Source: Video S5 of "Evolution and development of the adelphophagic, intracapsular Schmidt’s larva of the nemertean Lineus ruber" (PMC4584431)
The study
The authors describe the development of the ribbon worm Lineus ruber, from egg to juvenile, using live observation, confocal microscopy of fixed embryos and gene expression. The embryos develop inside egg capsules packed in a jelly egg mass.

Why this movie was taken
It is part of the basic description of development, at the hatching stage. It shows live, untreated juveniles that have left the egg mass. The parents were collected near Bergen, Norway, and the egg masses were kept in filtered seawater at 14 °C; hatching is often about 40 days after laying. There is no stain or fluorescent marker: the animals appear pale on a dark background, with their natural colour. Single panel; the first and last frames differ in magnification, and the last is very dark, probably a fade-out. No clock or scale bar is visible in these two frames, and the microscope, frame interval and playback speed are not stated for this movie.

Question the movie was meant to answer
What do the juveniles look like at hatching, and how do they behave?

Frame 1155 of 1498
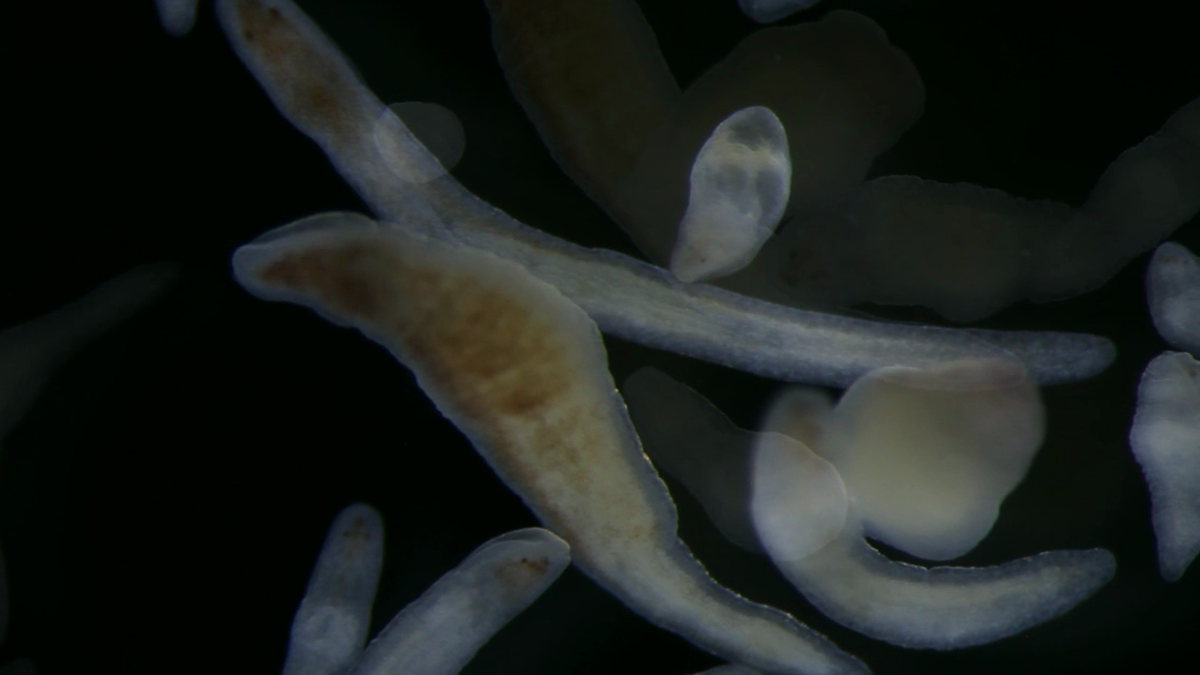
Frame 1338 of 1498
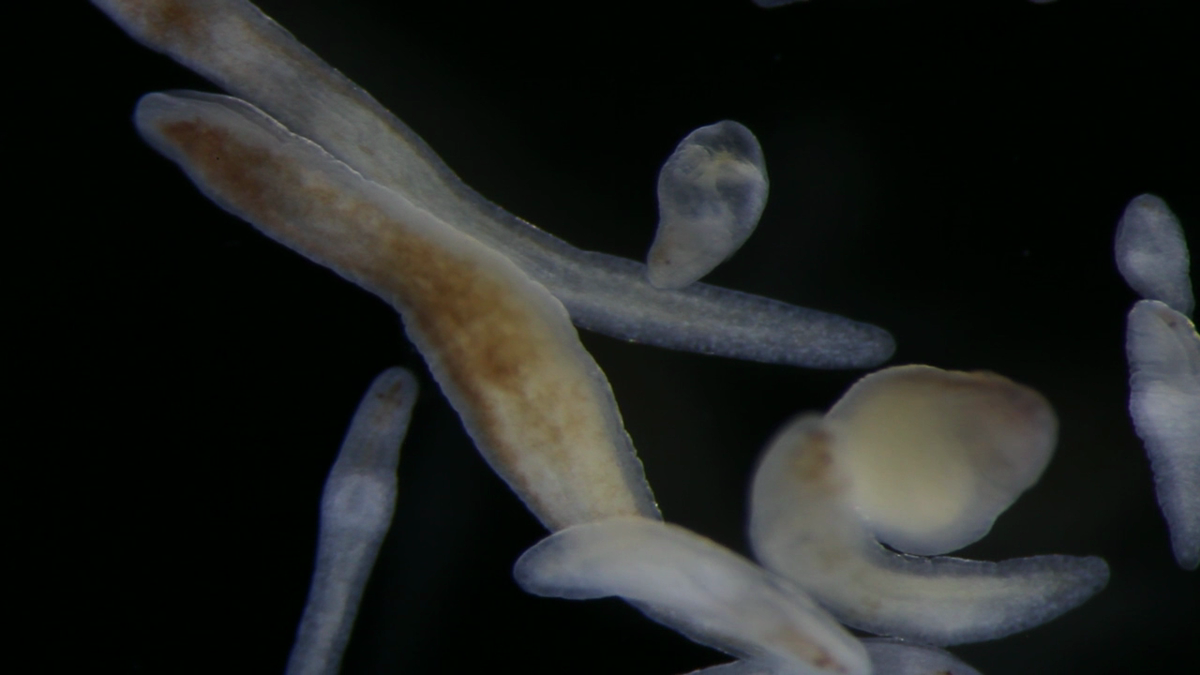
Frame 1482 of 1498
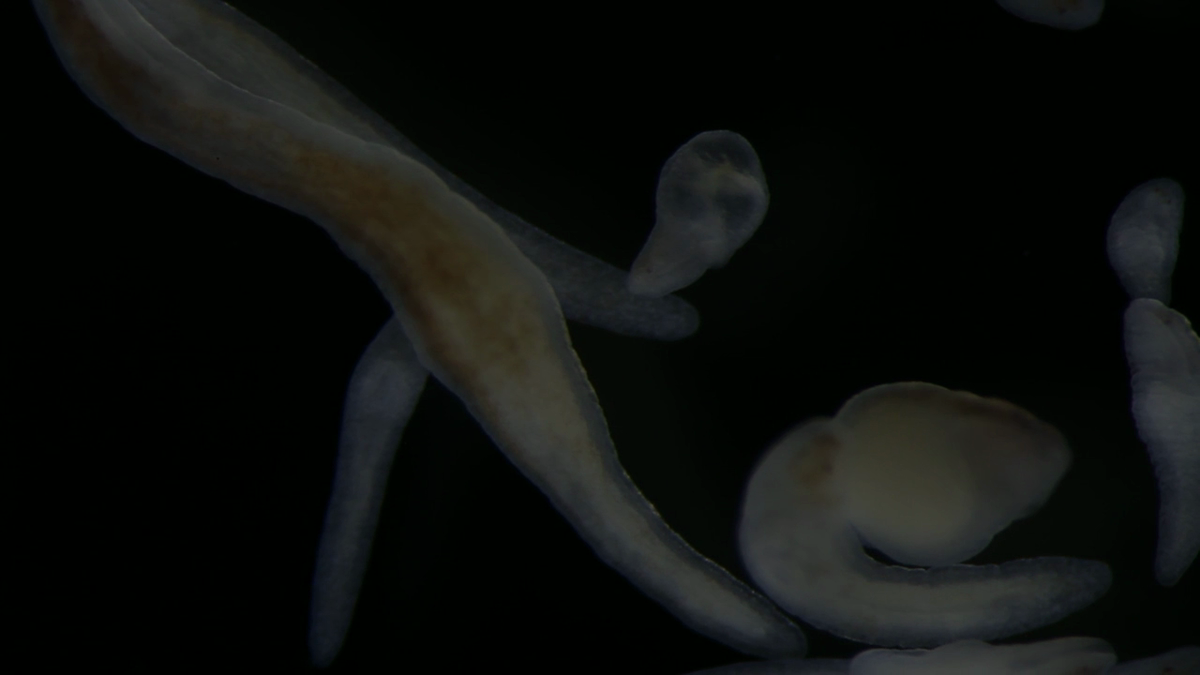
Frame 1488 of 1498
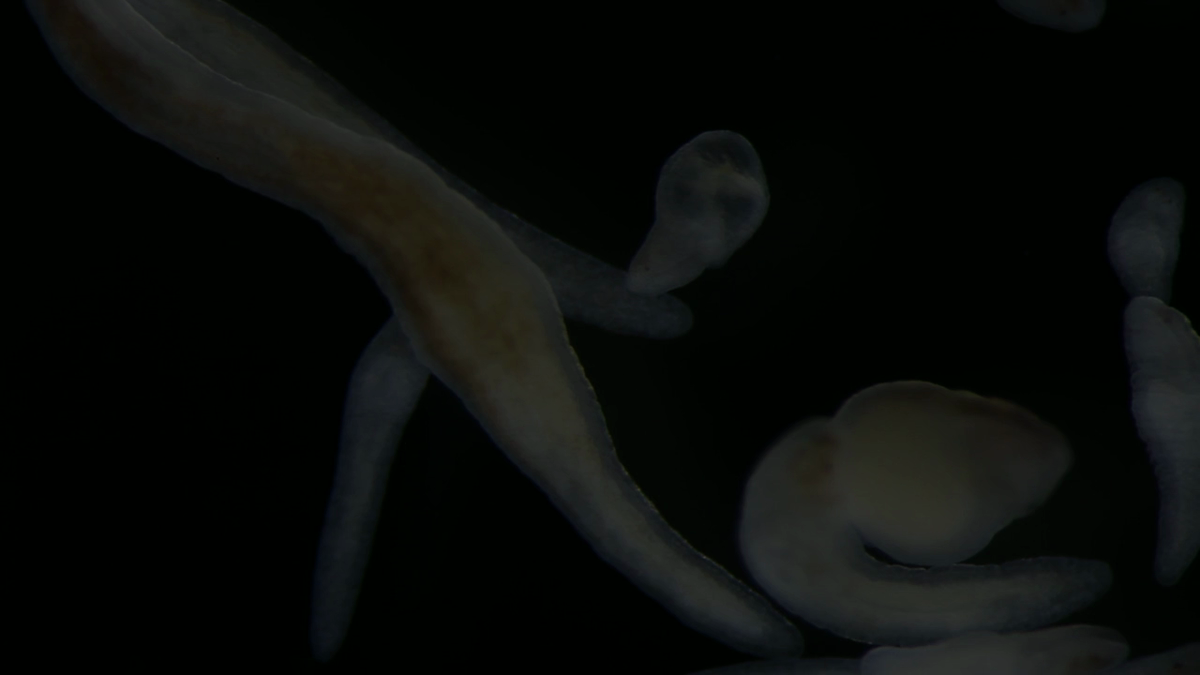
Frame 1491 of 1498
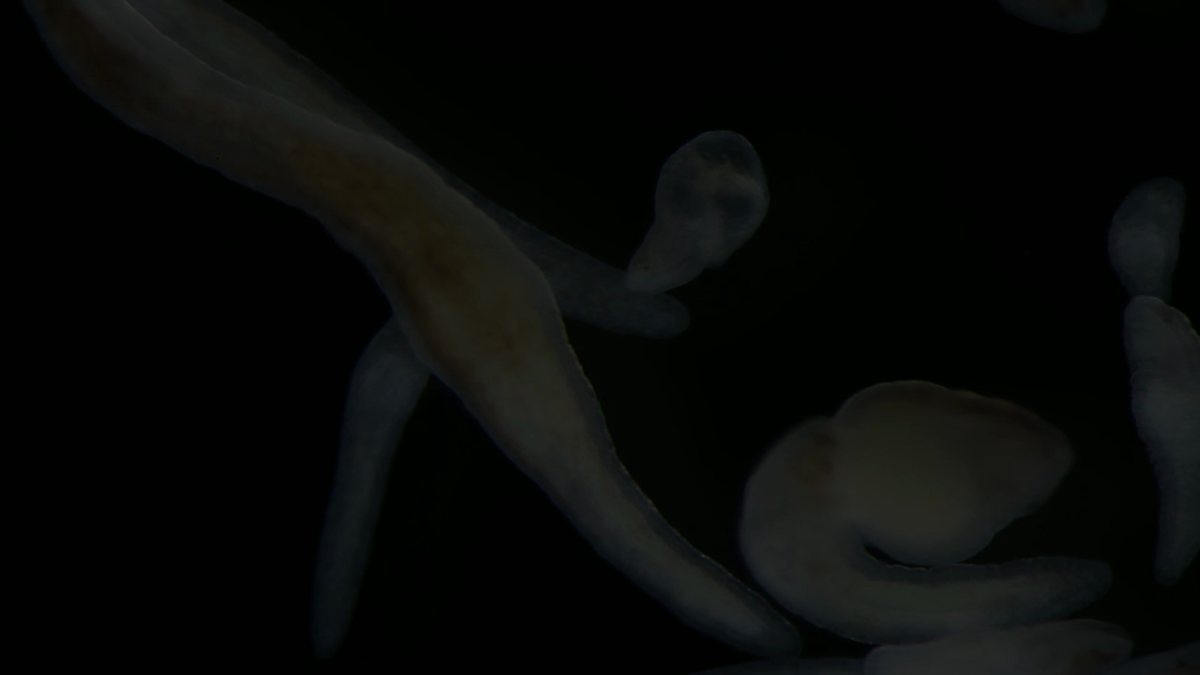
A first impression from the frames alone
One hatchling has a clear, vesicle-like blunt half with a mobile looped cord and pale strands inside. Frames: the spotted end is dense, but the blunt end is a transparent bag with pale yellowish strands and a loop that change arrangement as the body shortens and stretches (1155, 1249, 1331, 1414). No other hatchling in the movie looks like this; most have an opaque trunk. Inference: this could be a poorly fed individual with an empty folded gut, a coiled proboscis in a distended cavity, osmotic swelling, or an abnormal trunk. A hatchling with little opaque content would be of interest in a species whose larvae feed on siblings, because it may show what happens to a juvenile that won few embryos.

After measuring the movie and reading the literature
One ribbon-worm hatchling has a clear, bag-like trunk
One of nine young ribbon-worm hatchlings measured in the movie has a dense, eye-spotted head but a see-through trunk in which a pale cord changes position; the cause was not tested.

Limits first. Nothing in this movie identifies the cord or the cavity, and the cause is untested: there is no section, stain, feeding record or follow-up. A motion test also came out negative.

What is seen is one live Lineus ruber hatchling, 1 of at most 9 measured, with an ordinary dense head carrying a reddish patch and a dark spot, and a clear blunt half. A thin bright wall surrounds dark spaces crossed by a yellowish band, with a smooth pale cord beside it. By eye, the cord is a ring at 1231-1249, two blunt tips at 1267-1285 and an arch at 1303-1339. The animal also rolls a little, since the visible eye spots change between 1156 and 1249, so not all of that shift need be internal. The scene outlasts the cross-fade, so it is not two clips overlaid.

Brightness agrees with the eye. In the ninth tenth of body length it is 0.54-0.60 of the maximum, against 0.73-0.89 in two comparators. The dark-to-bright ratio is 0.43-0.45, against 0.58-0.86 in eight. All comparators are in other clips with other lighting, and the extreme tip separates poorly. The first reader's claim that no other hatchling looks like this holds for the animals examined, no wider.

The suggestion that this juvenile won few embryos cannot be judged. Smaller-looking round and spindle hatchlings are opaque, and slender pale ones are worm-shaped. That speaks against small size or little food alone, provided the clips share a magnification. My best guess is a malformed or fluid-swollen trunk with a slack proboscis and shrunken gut (about 45%, inference). An empty expanded gut (25%), a damaged animal (15%) and viewing angle (10%) remain possible.

None of the three other movies opened repeats it. The hatching movie has one small translucent unhatched body with a yellow lump, a weak parallel.

The paper cites this very movie for the statement that size and morphology vary at hatching while most juveniles behave normally. Its figures of juveniles show yolk-filled guts, and Figure S2 mentions 'less matured juveniles'. Greater hatchling size variation under sibling-eating is known in snails. What is left as new is the description of one odd animal. Counting such animals per egg mass and sectioning one would decide between the readings.

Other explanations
1. Poorly fed juvenile with an empty, expanded gut; strands are gut folds or yolk remnants (about 25%). For: the gut is yolk-filled only in 'most' juveniles and yolk load affects shape. Against: smaller-looking hatchlings are opaque, pale ones slender. Feeding history unknown, so not refuted.

2. Damaged, osmotically swollen or dying animal (about 15%). For: balloon-like thin wall. Against: outline intact, body still changes shape (fitted length about 188 to 166 px, 1180 to 1270, a check, though rolling could contribute), neighbours look normal. Overlaps with the best guess; no follow-up.

3. Normal juvenile at a favourable angle or focus (about 10%). For: the cord could be an ordinary proboscis; some rolling occurs. Against: the look lasts more than 300 frames and 8 of 8 measured comparators lack it, though they are in other clips.

4. Swallowed sibling as in Fig. 6B (about 3%). Against: that is a compact body in dense yolk.

5. Video blend or display artefact (about 2%). Against: lasts well beyond the cross-fade.

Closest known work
Nearest: PMC4584431 (source; passages and figures opened). Same species and movie; reports variable size and morphology at hatching and yolk load shaping the body. Left as new: only the description of this one animal's clear trunk and moving cord.

PMC4114838 (passages opened): snail embryos given killed siblings; states that adelphophagy increases hatchling size variation. Size only; no clear or swollen form in the passages.

PMC6322484 (passages opened): Boccardia larvae that do or do not eat siblings; non-feeders hatch earlier-staged as a normal larval type.

PMC3014920 (passages opened): pilidium development, body spaces and proboscis origin; no such hatchling in the passages.

PMC3160363 (passages opened): Lineus viridis; acoelomate organization, rhynchocoel enclosed by the brain; no abnormal juveniles in the passages.

PMC3689673 (search result only): sibling cannibalism in Crepidula.

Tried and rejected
Optical flow for extra internal motion: negative; the cord's rearrangement therefore rests on frames read by eye. More clear-trunked hatchlings in clips 1-3: none found. MOESM5 translucent sphere: larva-like, not comparable. MOESM6 unhatched body: weak partial resemblance. Cross-fade artefact: rejected. Last-tenth brightness: poor separator. Mask measurements judged unreliable and not used: spindle at 1000 and round at 757, target area after 1369 where the slender worm touches.

